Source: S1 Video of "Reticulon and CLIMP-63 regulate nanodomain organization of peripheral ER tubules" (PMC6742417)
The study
The authors use STED super-resolution microscopy, which resolves finer detail than diffraction-limited confocal microscopy, to study the tubules of the peripheral endoplasmic reticulum (ER) in cultured cells, and test what ER-shaping proteins do there.

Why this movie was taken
It is part of the basic description of the ER in live cells, with no knockdown or ER-shaping protein overexpression. Human HT-1080 fibrosarcoma cells express one of two green reporters: ERmoxGFP, which fills the ER lumen, or Sec61βGFP, which marks the ER membrane. The caption lists four recordings: (a) confocal ERmoxGFP; (b) STED ERmoxGFP; (c) confocal Sec61βGFP; (d) STED Sec61βGFP. They seem to be shown one after another, one field at a time, with the clock restarting; this is inferred from the frames, which carry no panel letters. Imaging at 37°C in the cell periphery, field about 15 µm wide, 0.8 s per frame. The caption says 40 s; the clock in the last frame reads 32.8 s. Scale bar 5 µm.

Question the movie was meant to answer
How is each reporter distributed along peripheral ER tubules when viewed by confocal and by STED, and how does that distribution behave over time?

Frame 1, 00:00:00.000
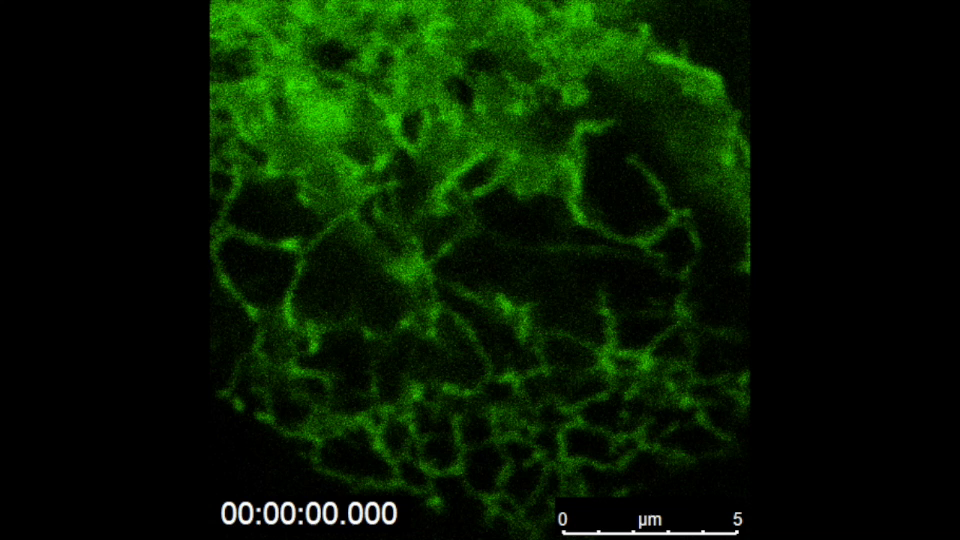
The endoplasmic reticulum (ER) of this HT-1080 cell is one continuous membrane enclosing a shared lumen, where proteins fold and calcium is stored. In cultured cells generally, reticulons and REEPs curve its membrane into tubules, atlastins fuse tubules at three-way junctions, and motors and growing microtubule tips pull out new branches. If the recordings follow the caption's order, this is confocal ERmoxGFP, so signal reports the amount of lumen in each spot, while Sec61βGFP will later report membrane. Comparing the two, by confocal and STED, asks whether lumen and membrane are spread evenly along tubules and whether that pattern shifts over seconds.

At the start, the ER is an intact, mostly interconnected network. One side, probably toward the cell interior, holds a broad, nearly continuous expanse with small gaps, which could be sheets or a tubule mesh too dense for confocal to separate. From it, tubules run out to three-way junctions, enclosing large polygons and then a finer mesh near the opposite edge. A few tubules seem to end freely, though they may only leave the focal plane. Lumenal marker fills most tubules without clear breaks, and some junctions are brighter, probably because they hold more volume. Tubules are typically narrower than confocal resolution, so their apparent width and smoothness are not yet informative. A single frame cannot show movement.

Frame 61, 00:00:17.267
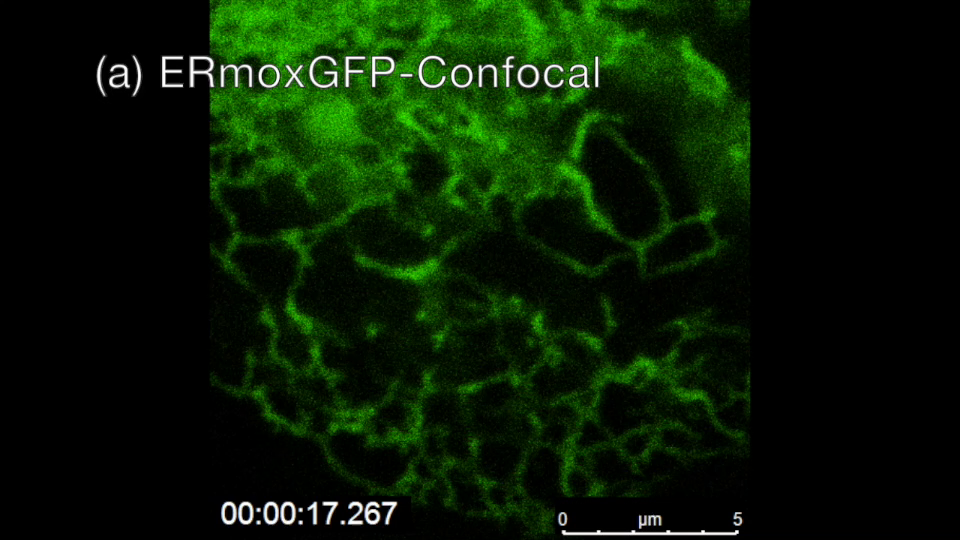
The ER is rewiring its tubules within seconds while staying a connected lumenal network, and the on-screen label now confirms this is confocal ERmoxGFP. The loose-ended tubule noted earlier crosses roughly 1 µm and meets the one opposite by about 2 s, but a clear gap of about 0.4 µm reopens at 3.5 s. Contact returns by 4–5 s, and the large polygon it closes then lasts to 17 s. The first touch may have been a tether without fusion and the second a fusion, probably through atlastin, although a tip dipping out of focus could look similar. Beside it, a smaller loop opens around 5 s as one side lets go of the peripheral mesh, then closes again by about 11 s. Next to both, a faint tubule already running along the dense region bows outward and widens the polygon it bounds.

The bright central hub loses several of its radiating tubules and, after about 11 s, spreads into a crescent, so its lumen and membrane were probably redistributed as tension from those tubules changed. The fine peripheral mesh is extensively rearranged. Motors or microtubule growth could drive this, but neither is labelled. Confocal still shows lumenal marker along most tubules, with uneven intensity but no resolved repeating pattern.

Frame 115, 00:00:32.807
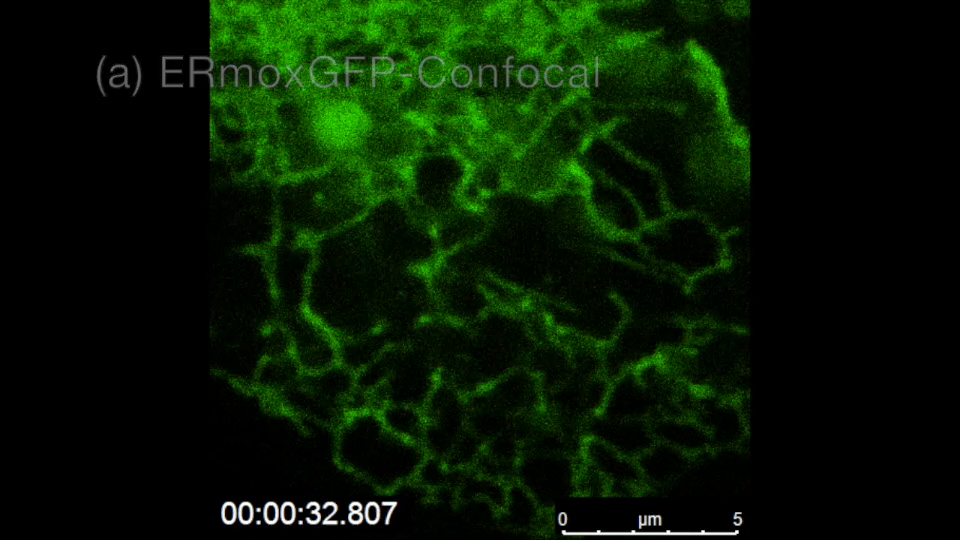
The ER keeps remodelling by extending, merging and withdrawing tubules. Near one edge, a nearly straight tubule emerges from the dense region by about 21 s, its tip advances at roughly 0.7–0.8 µm/s, and it crosses an older cross-link by 22.4 s and reaches an older tubule by 23.3 s. That older tubule draws in and seems to merge with it by 30 s; by 33 s the cross-link to the next junction shows a gap. Because the tip is seen to advance step by step, growth is likelier than entry from another focal plane; the straight path and speed suggest motor-driven sliding along a microtubule, then junctions sliding together. On the far side of the dense region a second straight tubule extends from about 22 s and keeps a free tip to the end.

The crescent shortens back into a compact, branched junction, so its spreading was reversible, probably as pull from its tubules changed. The polygon beside the dense region narrows to a slit from about 20 s as its bowed tubule straightens, while a new tubule subdivides its larger neighbour between 23 and 25 s. A rounded lumenal accumulation in the dense region stays put and brightens by roughly a third, through filling or focus. Lumenal marker still follows most tubules, and confocal resolves no regular pattern.

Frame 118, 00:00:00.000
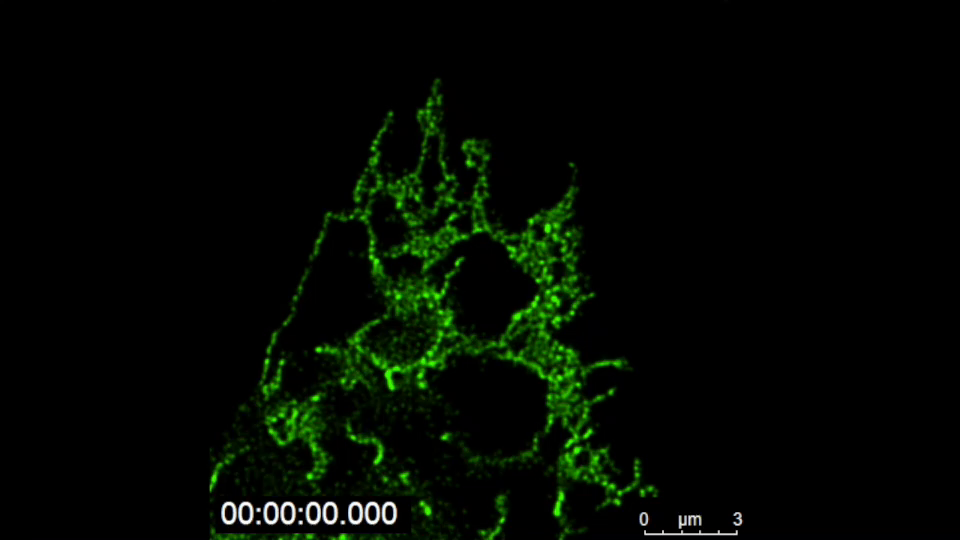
This is a different cell, so nothing here continues the earlier remodelling. If the caption's order holds, it is the STED ERmoxGFP recording, though no label confirms that yet. Its ER again forms tubules around large polygons, with branches reaching toward what is probably the cell edge and several apparently free tips.

The lumenal marker no longer looks continuous: along single tubules, including the long one at the side, it sits in a row of puncta roughly 0.3–0.4 µm apart with dimmer stretches between. Tubules may alternate between lumen-rich swellings and narrower segments, or lumenal content may cluster; sparse photon counts and image processing could also exaggerate beading. Persistence and movement over the next seconds should help separate these.

Broader areas resolve into dense clusters of puncta with small dark gaps, which probably represent tightly packed tubules or perforated sheets, as described in other cells (PMC6314542). Isolated segments nearer the interior probably continue out of focus.

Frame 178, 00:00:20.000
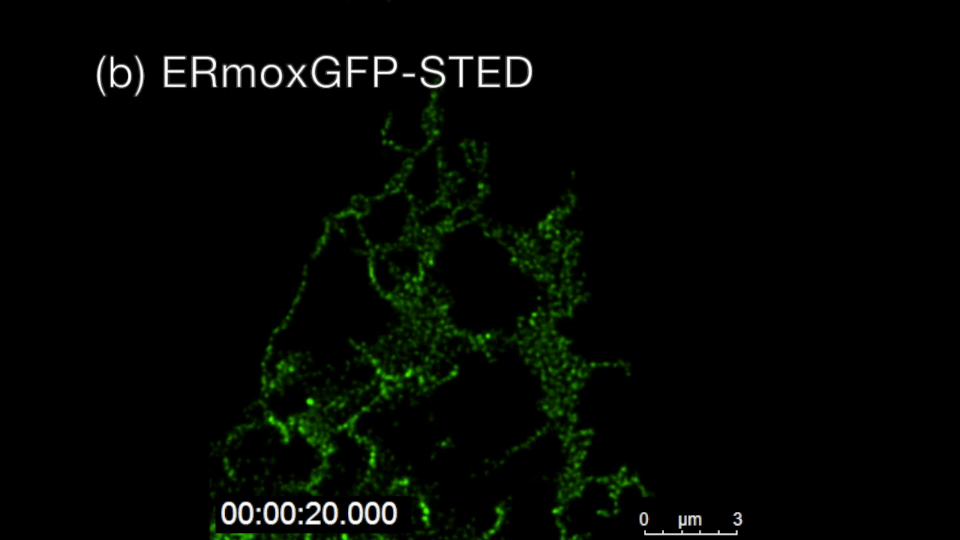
The ER keeps its punctate lumenal pattern while its tubules rearrange, and the label now confirms STED ERmoxGFP. The long side tubule stays in place and looks beaded throughout, so beading is not peculiar to the first frame. From one second to the next, however, its bright spots line up no better than chance, so the beads are not holding fixed sites for a second or more; lumenal swellings that move quickly and photon noise both remain possible.

The central ring, already faintly punctate inside, fills into a broad patch by about 3 s, probably as a sheet or dense tubule matrix spreads or shifts into focus. The free-ended tubule beside it shortens step by step over the same seconds, withdrawing about 1 µm into the patch. By 13–16 s, a tubule links this patch to the cluster nearer the interior. The bridge between the patch and the dense region opposite persists to 16 s but shows a gap by 19–20 s, suggesting that it broke, thinned or left focus. Near the probable cell edge, neighbouring branches become connected around a loop.

The overall dimming, to about half by 12 s, probably reflects photobleaching rather than loss of lumen, and makes faint gaps less certain.

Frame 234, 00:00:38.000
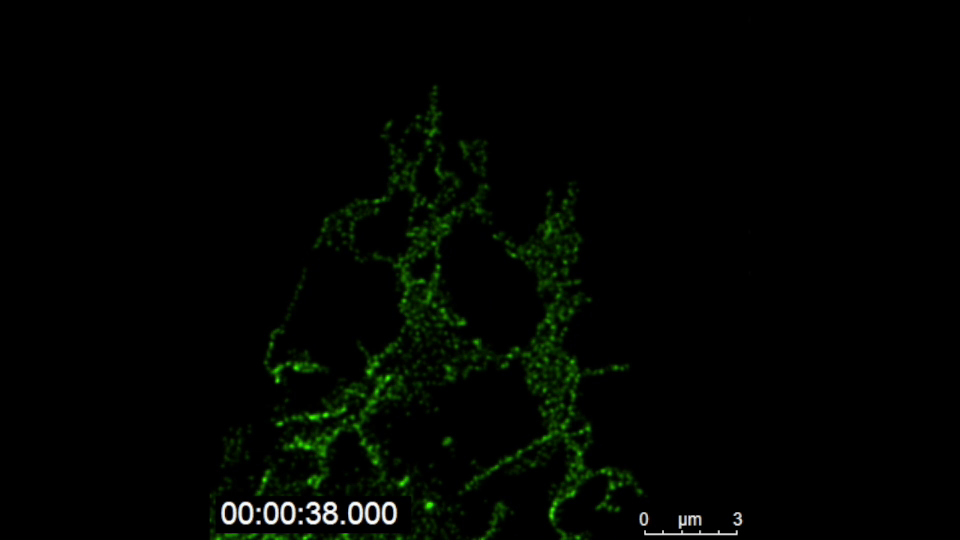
The ER keeps trading tubules for denser patches, with its lumenal marker still punctate. The bridge from the central patch to the opposite dense region stays faint or broken for about 4 s, then is continuous again by 24–26 s, so the gap I noted at 20 s was probably thinning, a short-lived break or a focus change rather than a lasting loss. Beside the patch, a tubule draws inward and the polygon it bounds shrinks to a small hole by 29 s, as if the membranes were merging. Meanwhile, the corner junction of the long side tubule broadens into a small punctate triangle.

A short side branch near the lower end of that tubule curls into a hook by about 24–26 s. Just beyond it, the tubule stays joined to the interior cluster until 30 s, then parts by 32–33 s and its stub shortens, as a detached, retracting end would, though focus loss is possible. A straight tubule becomes clear by 36 s along a path faintly seen at 20 s, perhaps guided by an unlabelled microtubule.

Beads persist even as tubules move, but no bead keeps its site along the steady side tubule between seconds, and the dim signal makes photon noise harder to exclude.

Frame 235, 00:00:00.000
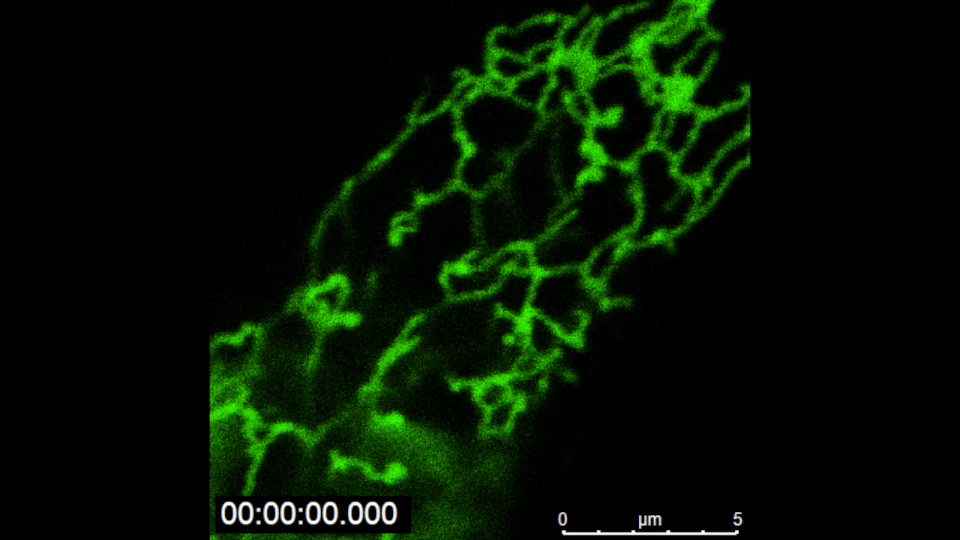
This is a third cell, so its ER does not continue the earlier rearrangements. If the caption's order holds, the reporter is now Sec61βGFP by confocal, so signal should follow the amount of ER membrane rather than lumen; no label confirms this yet.

The ER membrane forms polygons of tubules joined at three-way junctions, with a tighter mesh and several compact bright patches at one end. Those patches are probably small sheets or unresolved tubule clusters, which pack more membrane into each spot. Short, blunt or hooked branches may be growing or retracting tips, but one frame cannot say which. Faint tubules and seemingly isolated pieces near the hazy region, probably thicker cytoplasm, likely continue out of focus.

The membrane looks continuous along most tubules, with brighter swellings but no regular beads. That does not yet set it apart from the lumen, which also looked continuous by confocal; the matching STED recording is the fair comparison.

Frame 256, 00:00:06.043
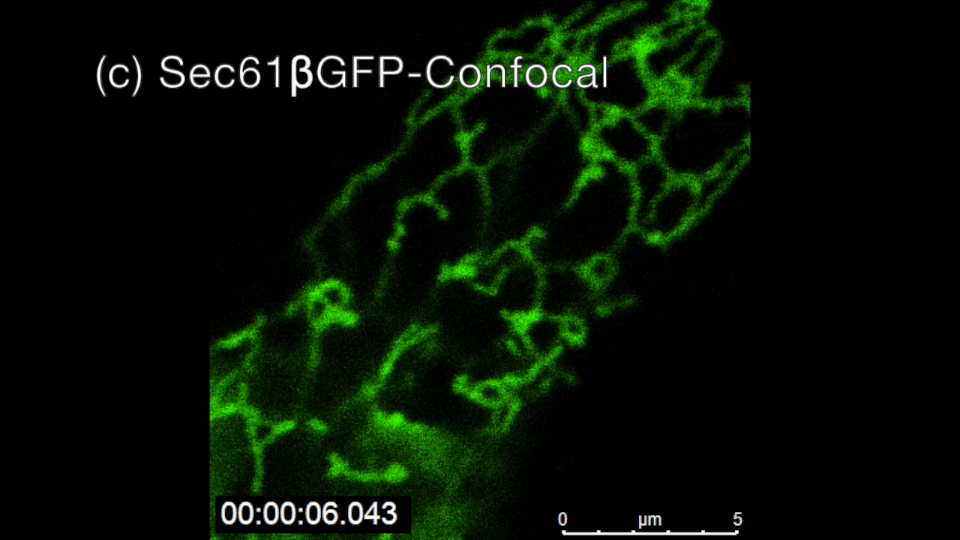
The ER is making and breaking tubule connections within seconds, and the label now confirms this is confocal Sec61βGFP. At the blunt membrane patch on the end of the central loop, membrane closes onto the neighbouring tubule by about 2.6 s and encloses a small polygon that lasts to 6 s, as expected if atlastin fused them. On the loop's other side, a free-ended tubule reaches the compact patch of the tighter mesh by about 1.7 s, but by 6 s that bridge has parted into two ends roughly 1 µm apart. It may only have tethered without fusing, or fused and been pulled apart; focus loss is also possible. A fainter tubule from the junction above to the loop's blunt patch dims and brightens but shows no clear break.

The long diagonal tubule shifts its attachment from the loop's lower limb to the blunt patch by 2.6–3.5 s, then its link fades around 5–6 s, suggesting detachment or a change of focus. Nearby, an elongated polygon rounds into a small ring, probably as its attachments weaken.

Membrane marker still looks continuous along most tubules, with uneven brightness but no regular beads.

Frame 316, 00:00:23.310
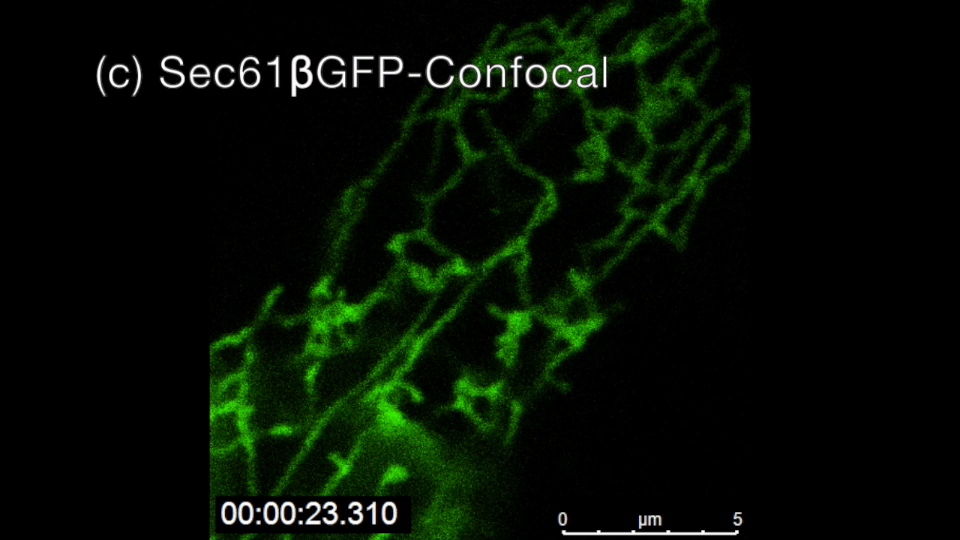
The ER is now bridging gaps with long, straight tubules. The free tubule beside the hazy cytoplasm lengthens by about 11 s, nearly stalls until 15 s, then meets the central network by about 16 s and stays joined, probably after fusing. A second tubule starts from deeper in the cell, reaches toward the haze by 13 s and withdraws by about 15 s; a new one sets out along nearly the same line at about 17 s and runs almost parallel to the first by 23 s. Its tip covers nearly 5 µm at about 0.9 µm/s, as motor-driven sliding along a microtubule would; such sliding, usually by kinesin-1, is the main form of ER motility in cultured cells (PMC7090928). Microtubules are unlabelled here, but a tip advancing frame by frame makes mere entry into focus unlikely.

The bridge that had parted at 6 s is rejoined within a second and holds to at least 13 s, so that break was not final; contact was probably retried. The small polygon on the blunt patch has closed by 11 s, and by 17–18 s the hooked tip joins the patch to enclose another.

Membrane marker remains uneven but mostly continuous, without the beading that STED showed for lumen; confocal may simply blur it. Slight dimming probably reflects bleaching.

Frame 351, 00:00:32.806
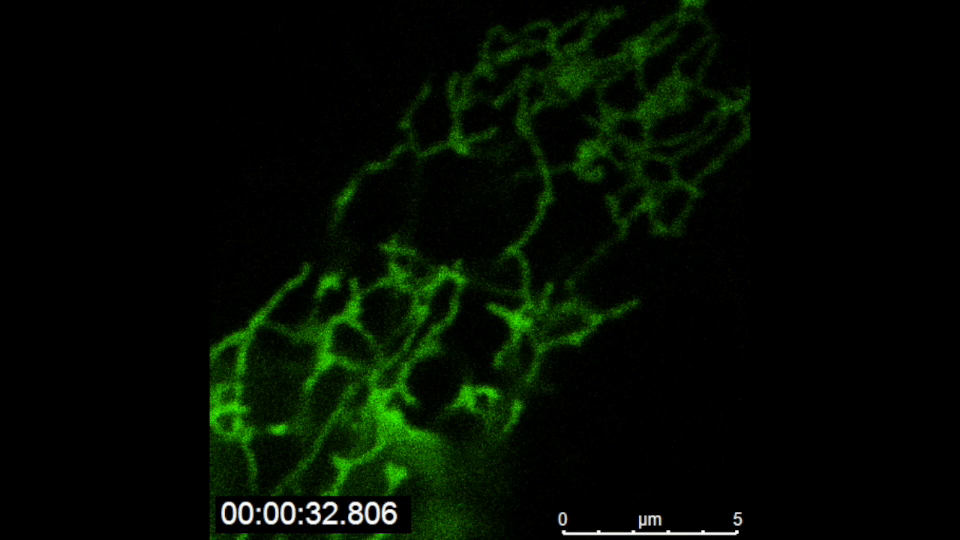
The ER is reconnecting its long tubules at new junctions while compact membrane patches open into a mesh. The second parallel tubule joins the membrane patch by about 24 s. The junction of the first then slides along its partner toward that patch between 24 and 27 s and merges there, closing a narrow loop. Sliding of a junction is therefore visible here, rather than a fresh fusion being needed to move the attachment. Only a thin link still runs from the patch to the central junction, and by 33 s it is barely visible, so it thinned, broke or left focus.

The tubule on the interior-facing side of the large polygon straightens by 27 s, then fades along most of its length. With no clear gap or recoiling ends, defocus or thinning is likelier than a snap. Meanwhile the inner cluster puts out short fingers by 27–29 s that meet the parallel tubules, turning it into linked polygons by 31–33 s, and two free tips lengthen by just under 1 µm, perhaps along unlabelled microtubules.

Membrane marker still follows most visible tubules without regular beads, so the comparison with lumen awaits STED.

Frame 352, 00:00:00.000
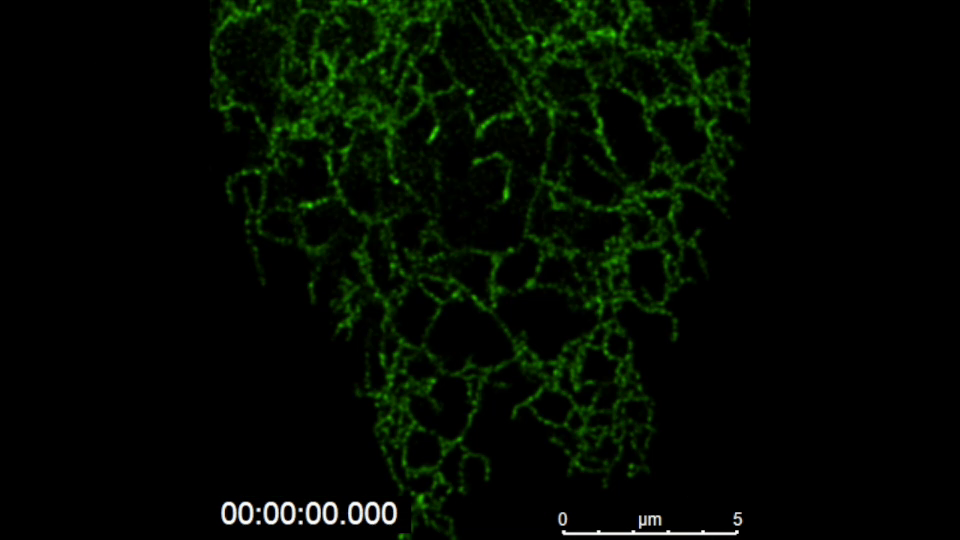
This fourth cell's ER again forms a connected tubular network, so nothing here continues the earlier remodelling. If the caption's order holds, this is Sec61βGFP by STED, the fair membrane counterpart to the lumen recording, though no label confirms it yet.

The ER reaches from a dense, probably interior-facing mesh into two tapering lobes, likely cell protrusions, with several apparently free tips at the margins. Large polygons sit between tight clusters whose holes are only a few tenths of a micrometre wide. Confocal would blur such clusters into sheet-like patches, which supports, but cannot prove, my earlier reading of the patches in the previous cell.

Membrane marker is beaded too, with dimmer stretches between closely spaced puncta, so punctate signal is not unique to the lumen. Tubules may vary in width, which would modulate both reporters, or Sec61β may cluster; low photon counts could bead either. A few short central segments look brighter and smoother, possibly moving or differently shaped tubules.

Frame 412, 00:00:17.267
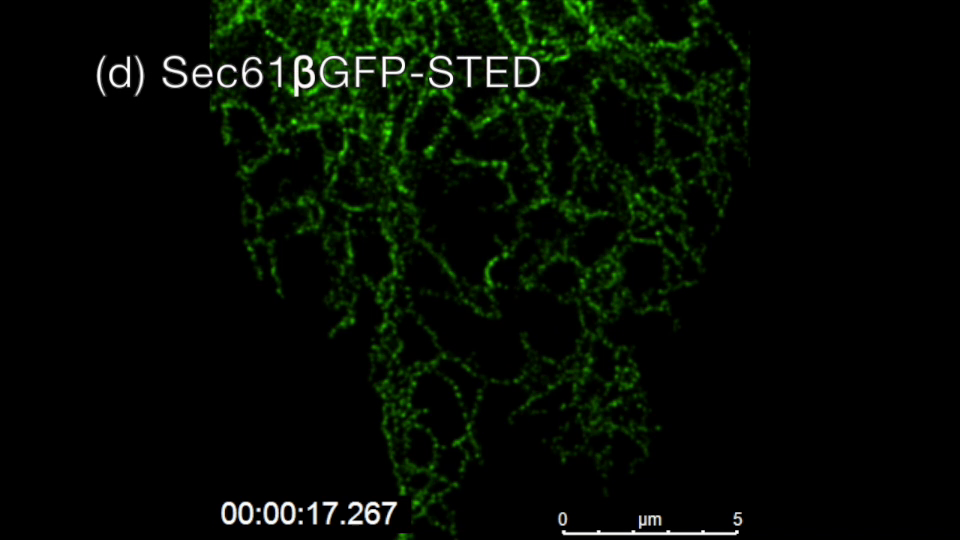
The ER is merging polygons and redrawing tubules while its membrane marker stays punctate; the label now confirms Sec61βGFP by STED. Between the two lobes, the wall of a central polygon loses its attachment to the link below by about 10 s and remains as a diagonal tubule, which straightens by 17 s as if under tension. Beside it, a smaller polygon opens and leaves one wall as a bright, curved tubule; its lower end meets the tip of the diagonal from about 9 s, forming a V. The connection to the right lobe shows a gap around 9 s, but a thin, beaded tubule nearly spans it at 17 s, so it was probably renewed or came back into focus. Within that lobe, clear loops give way to a finer, crowded mesh, probably by tubules merging.

The hooked tubule and the short bright segment near it hold their positions while neighbours rearrange, so my suggestion that these were moving tubules now looks unlikely; they may be locally anchored.

Both reporters therefore bead under STED, which fits varying tubule width, but individual beads cannot be tracked at this sampling, and dimming leaves photon noise possible.

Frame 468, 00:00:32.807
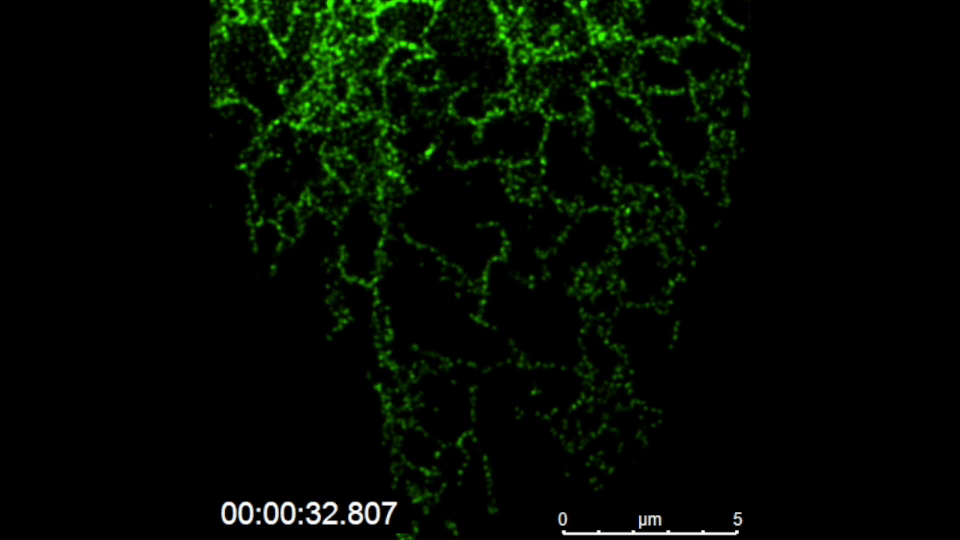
The ER is still rewiring while its membrane marker stays punctate, completing the picture that lumen and membrane both bead under STED. The V between the diagonal and the curved tubule, separate from the hook, zips together from its tip between about 17 and 21 s, turning into a three-way junction with a growing stem. The stem reaches a short free branch that points up from the link between the lobes by 22–23 s, as expected of two tips fusing, then loses that lower connection by about 30 s and again ends freely. The hook joins a tubule on its other side by about 23–25 s and later straightens, as if pulled, so it was not firmly anchored, as I suggested. The short bright segment does stay put, even as the tubule continuing from it fades.

Near the base of the left lobe, a mesh of tubules has gradually filled into a punctate patch by about 22 s, perhaps a small sheet or dense matrix, and below it a curved cross-link closes a polygon that lasts to 33 s.

Beading persists through these changes, consistent with tubules of varying width. Separate single-reporter cells cannot show whether lumenal and membrane beads coincide, and sparse, bleaching signal may exaggerate both.

